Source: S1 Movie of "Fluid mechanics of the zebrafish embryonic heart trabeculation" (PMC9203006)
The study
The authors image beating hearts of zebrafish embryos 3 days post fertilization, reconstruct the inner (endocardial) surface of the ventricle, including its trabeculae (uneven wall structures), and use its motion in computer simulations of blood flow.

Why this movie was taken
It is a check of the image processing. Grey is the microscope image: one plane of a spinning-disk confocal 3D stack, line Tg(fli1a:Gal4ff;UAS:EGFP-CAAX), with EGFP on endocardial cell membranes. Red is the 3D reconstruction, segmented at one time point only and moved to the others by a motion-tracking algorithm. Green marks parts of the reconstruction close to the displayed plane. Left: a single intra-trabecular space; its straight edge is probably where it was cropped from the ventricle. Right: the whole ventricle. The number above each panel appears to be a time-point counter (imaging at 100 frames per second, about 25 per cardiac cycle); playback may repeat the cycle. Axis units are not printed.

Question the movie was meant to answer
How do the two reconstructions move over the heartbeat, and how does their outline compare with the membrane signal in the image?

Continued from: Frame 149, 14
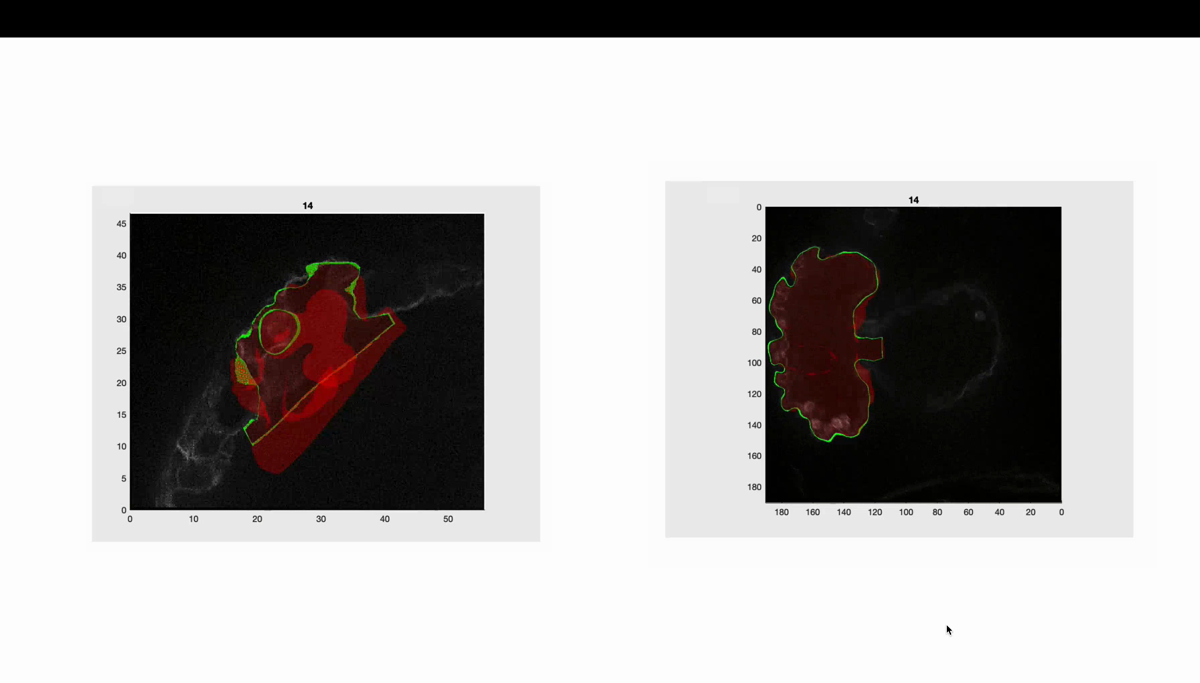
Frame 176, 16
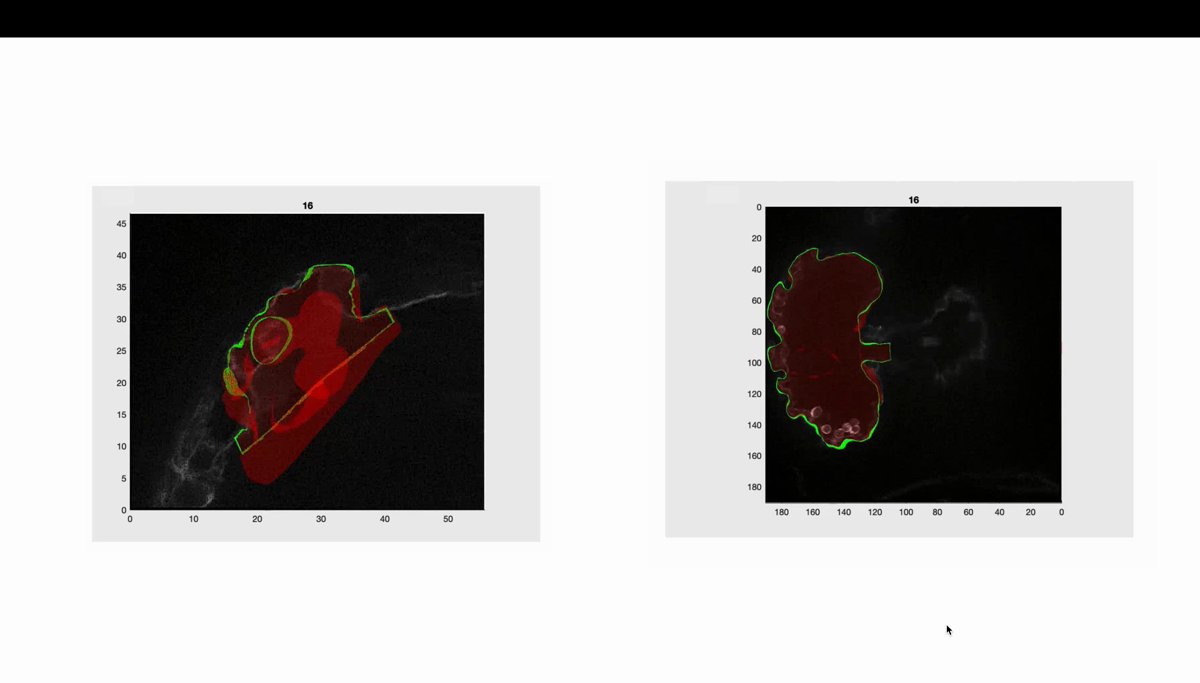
The atrium is probably contracting and pushing blood into the relaxing ventricle, as its outline shrinks by about another fifth in height over two time points (about 20 ms). The far wall, nearly still before, now moves toward the junction, and the lining crumples around a smaller chamber with a funnel leading to the neck. Inward movement from several sides with folding fits active contraction better than drift out of the plane, though the latter may add to it. The ventricular lining lengthens at the end with the round cells, and the neck advances. The cells there become separate, sharp rings, as they spread with the widening wall or are cut at a better level. A second rounded profile lies in the atrial funnel.

The small recess now widens along the wall: its cropped edge lengthens by about 7%, and the lower lobe moves outward with the oval profile, which keeps its size. This suggests the filling ventricle stretches the wall lengthwise, while local deepening remains unproven. At the upper lobe the meshed patch disappears, so the plane probably no longer grazes the surface there.

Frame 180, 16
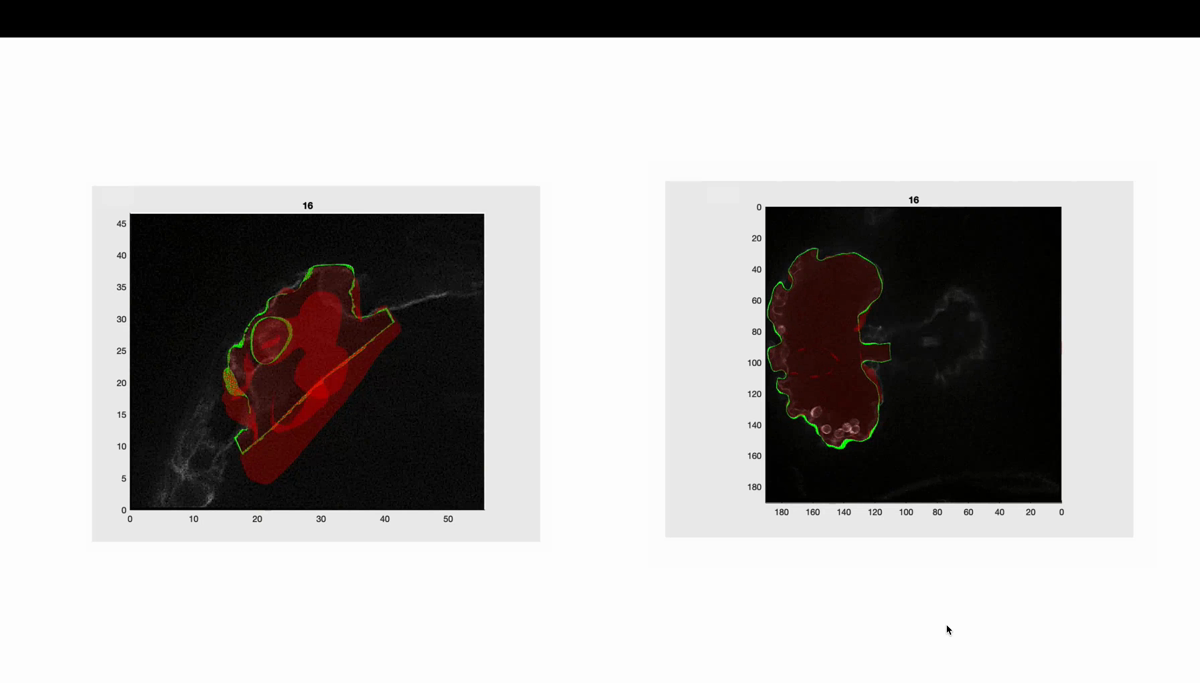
The heart does not visibly move: both counters stay at 16, and the ventricular lining, neck, crumpled atrial outline and oval profile in the recess keep their shape and place. The display is holding one recorded moment, so the case for atrial contraction filling the ventricle is neither strengthened nor weakened.

The held view shows why the rings at one ventricular end are better read as cells than as trabeculae. They are round, similar in size and mostly clustered, and the tracked surface draws no in-plane contour around them. In the two-colour movie of this heart, round cells at this end return to the same sites one beat later, while the surrounding gata1-only blood cells do not. They are therefore probably attached to the endocardium rather than circulating, and several carry both gata1 and the endothelial label. That fits cells of blood-forming type lodged on the lining, as described in other hearts of this age (PMC11366026).

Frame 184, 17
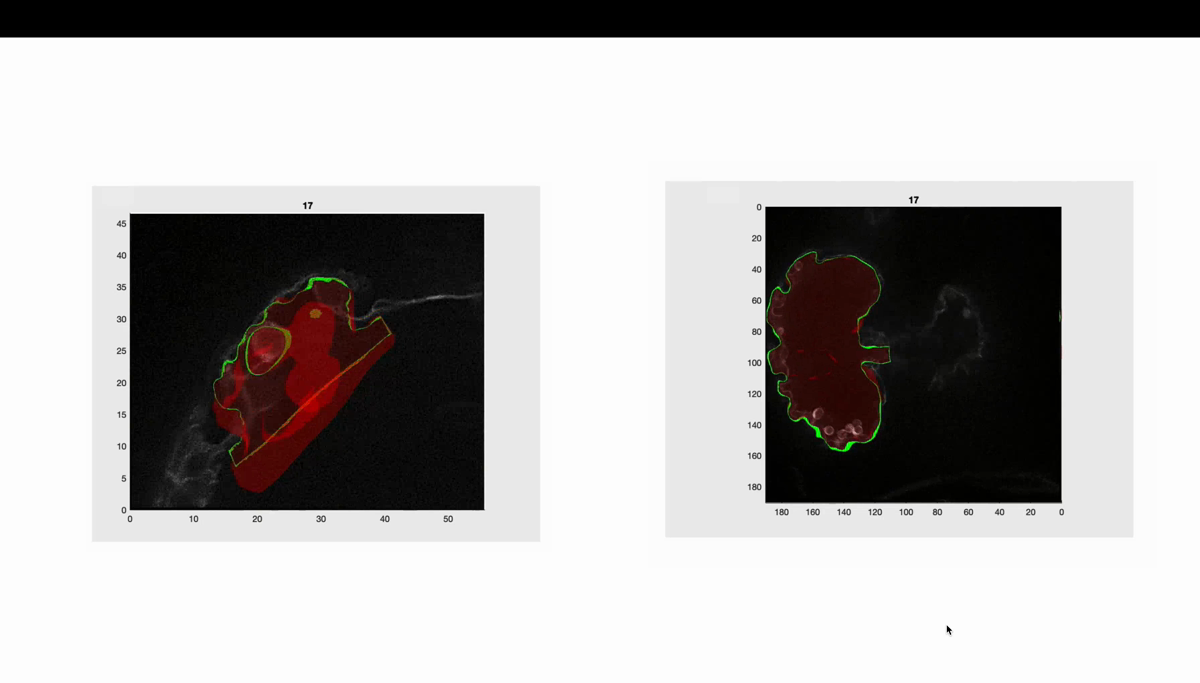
The ventricle is probably near full and atrial emptying is tailing off, the expected end of diastole. The ventricular lining shifts slightly toward the end with the round cells, with almost no change in length or width, and the neck stops advancing. The atrium stays small without clear further shrinkage, although its funnel fades. The round cells travel with the wall in much the same arrangement, as expected if they are attached to it.

The small recess is carried along the wall with its cropped edge and oval profile, so displacement dominates over refilling. Its lower lobe now has a full in-plane outline where a meshed patch was, and a small patch appears on the upper strut; the plane probably now grazes that strut's sleeve, as expected if it had only left the section. EGFP-CAAX membrane now lies outside the tracked contour along much of the outer wall and near the cropped edge, so the tracked surface no longer coincides with the lining here.

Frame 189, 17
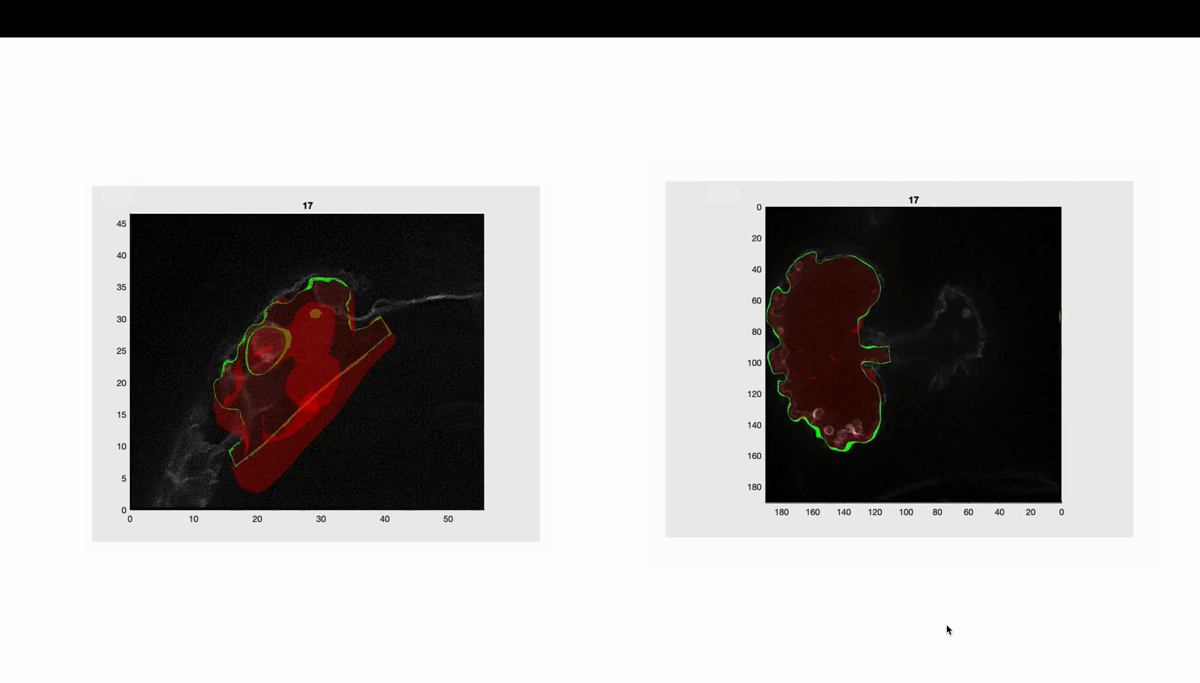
The ventricle, its neck, the atrium and the small recess do not visibly move. Both counters stay at 17, so the display is holding one recorded moment near the probable end of diastole. The unchanged chambers are not evidence of a pause between filling and the next contraction.

The held view does not settle what separates the recess's contour from its lining. Along the recess's outer wall the EGFP-CAAX membrane lies outside the contour, which would suit a surface that moved inward too soon, one that lagged behind an outward-moving wall, or blurred membrane from a neighbouring depth. Near the notch by the cropped edge, a faint membrane strand seems to continue inside the tracked outline, so the mismatch is probably local rather than one uniform shift. If so, motion of the recess's lining is less certain there than movement of the recess as a whole.

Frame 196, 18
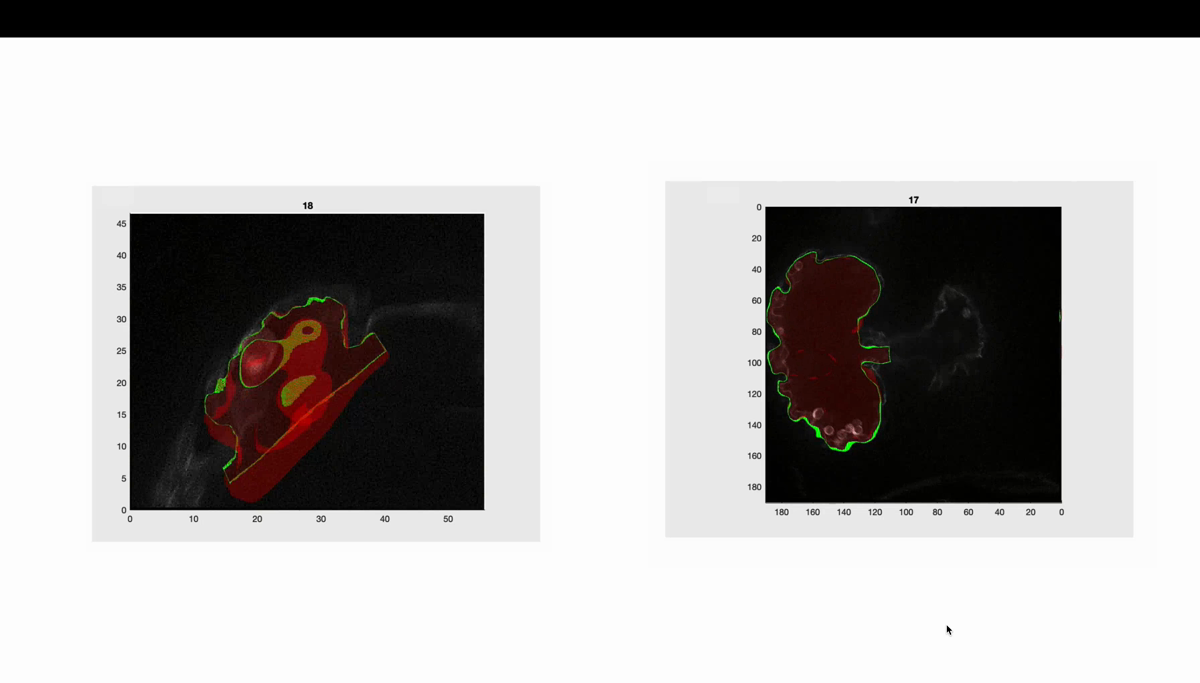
The recess has probably stopped being carried outward and may be entering the next contraction, but nothing yet shows it being squeezed. Its outer lobes, oval strut sleeve and cropped edge all move together, mostly along the wall with a smaller inward component. The cropped edge keeps its length; the upper side shallows slightly while the lower lobe deepens a little, so local emptying is not evident. Pull from ventricular muscle elsewhere could do this, as could movement of the whole heart. The whole-ventricle panel still reads 17 and cannot help decide.

The plane now cuts the tracked sleeves of the struts again: the upper patch becomes a ring with a band reaching the oval sleeve, and a patch returns on the lower strut. That reappearance strengthens the shifting-section reading over struts breaking or forming. EGFP-CAAX membranes blur, probably from rapid motion or defocus, and haze remains outside the contour along the outer wall, so local tracking accuracy is harder to judge.

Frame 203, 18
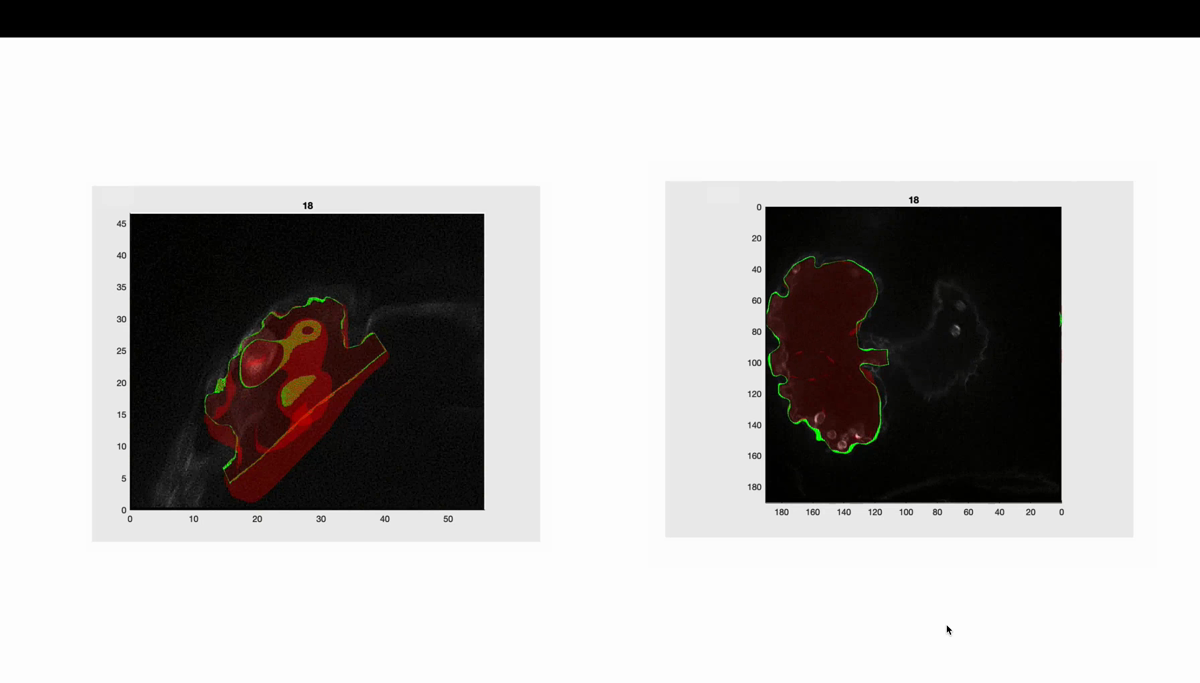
The atrium has probably begun to relax and refill while the ventricle starts to contract, so the two chambers again change in opposite directions. The atrial outline grows for the first time since emptying began, mostly away from the ventricle and at both ends, and its crumpled lining smooths into a rounder wall. The ventricular lining draws in slightly at the end away from the round cells and at its upper atrial-side lobe, and the neck backs off a little; its outline loses only about 2% in area. These ventricular shifts are small, so whole-heart movement could contribute. The small recess is unchanged because its panel was already at 18.

A second bright rounded profile now lies in mid-lumen of the atrium, beside the one already near its wall, and both match the ventricular rings in size. They are probably similar rounded EGFP-positive cells, though whether these atrial ones are attached or carried by blood is not shown. In the ventricle some rings move farther than the nearby wall and their cluster loosens. Cells bulging into the lumen could swing on their attachments, or new ones could enter the section.

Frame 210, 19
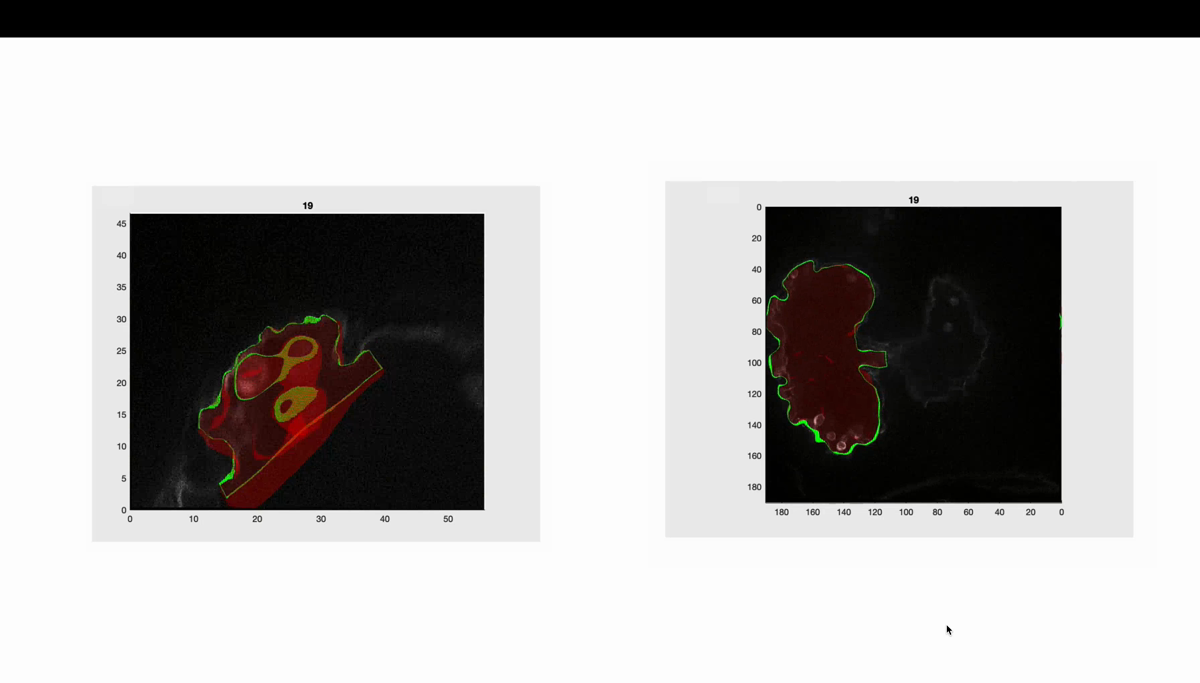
The ventricle is probably still in the opening phase of systole while the atrium refills, so the opposite trends of the last interval continue. The ventricular lining draws in slightly at the end away from the round cells, and the neck backs off a little more. The atrial outline becomes taller and more upright, as expected for relaxing muscle stretched by incoming blood, although a shifting section could contribute. The rounded atrial profiles fade and move slightly toward the ventricle, while the round cells in the ventricle nearly keep their places.

The small recess is pulled further inward and along the wall with its cropped edge, but it is not being squeezed: its upper side keeps its depth and the lower lobe deepens slightly. Wall displacement therefore seems to precede any local emptying. The upper strut's opening widens and the lower strut's solid patch gains one, probably because the plane now cuts farther through their sleeves. Membrane haze outside the outer contour weakens, so the earlier mismatch was probably partly out-of-focus signal.

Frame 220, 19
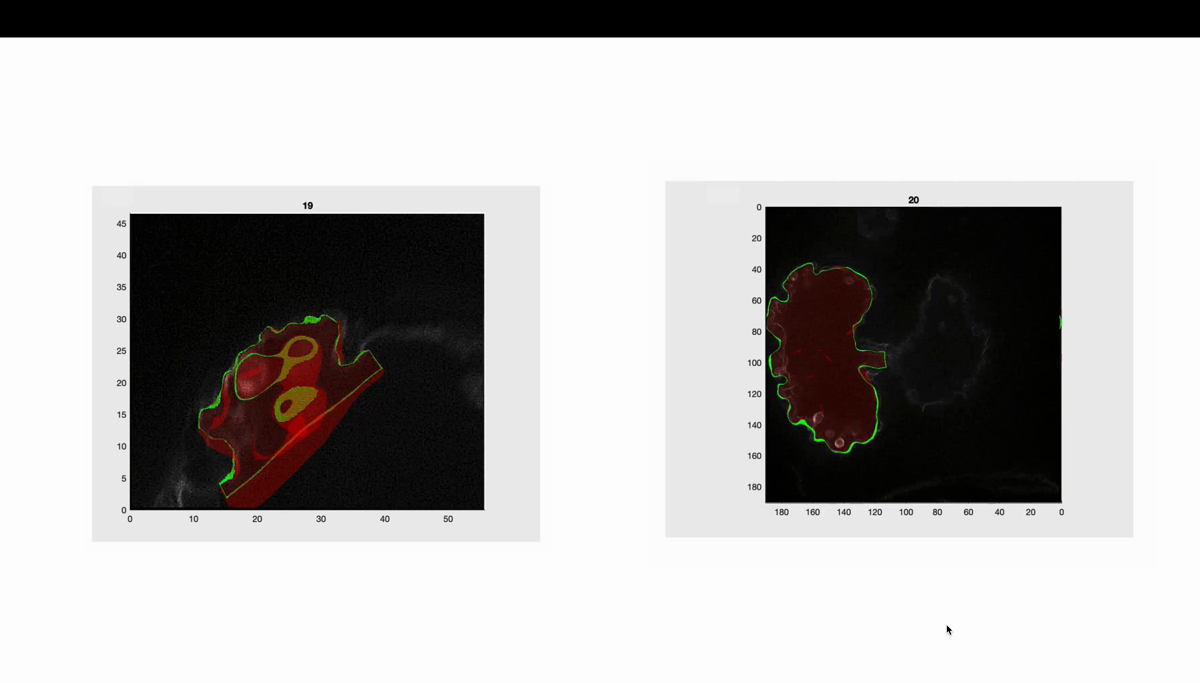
The ventricle now looks more convincingly in early systole, because both ends of its lining draw toward each other. The long axis shortens by about 2% in one time point, whereas earlier only the end away from the round cells had retreated. Whole-heart displacement alone would move both ends the same way, so muscle shortening is likelier, though tilt could contribute. The neck stays nearly still and the ventricle barely narrows, so the junction is not yet being pulled farther into the ventricle. The atrium still lengthens slightly at its lower end, consistent with continued refilling.

Two of the four clearest round cells in the ventricle fade, while the other two shift slightly inward with the nearby wall, as attached cells would. The atrial profiles fade almost in place, so they are probably leaving the plane. EGFP-CAAX membrane lies just outside the contour along parts of the atrial-side wall, so the tracked surface has moved in slightly ahead of the lining there, or the section differs. The small recess is unchanged because its panel still shows 19.

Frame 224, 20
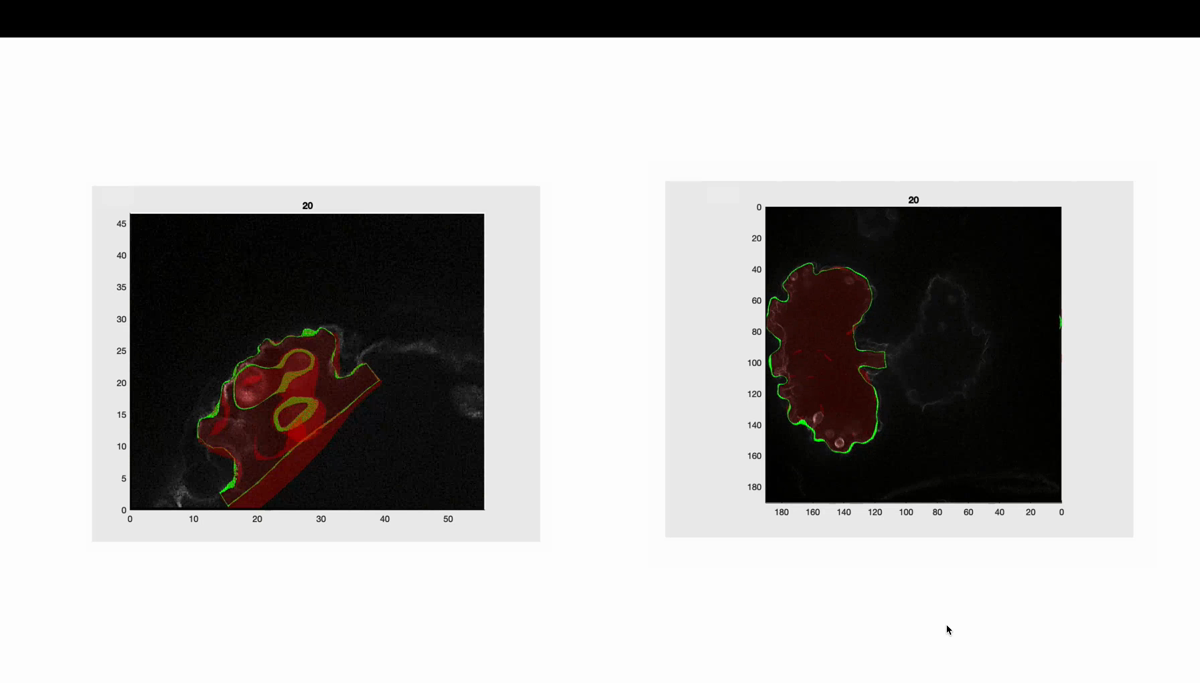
The small recess probably now feels the start of systole, as its lining begins to shorten along the wall while still being pulled inward. Its outer lobes draw together and its cropped edge shortens, each by only about 2%, close to the long-axis shortening seen in the ventricle at the same time point. Both could reflect muscle shortening along the wall, though tilt could contribute. The recess keeps most of its depth, so it is mainly being displaced and narrowed, and emptying into the main lumen remains unproven. The whole ventricle and atrium are unchanged because that panel was already at 20.

The lower strut patch opens into a wide ring, and the upper ring's opening now runs into the oval sleeve. These struts are probably branches of one trabecular network cut at a new depth, rather than struts fusing within 10 ms. EGFP-CAAX membrane still lies outside the contour beside the upper notch, so the tracked surface fits loosely there.

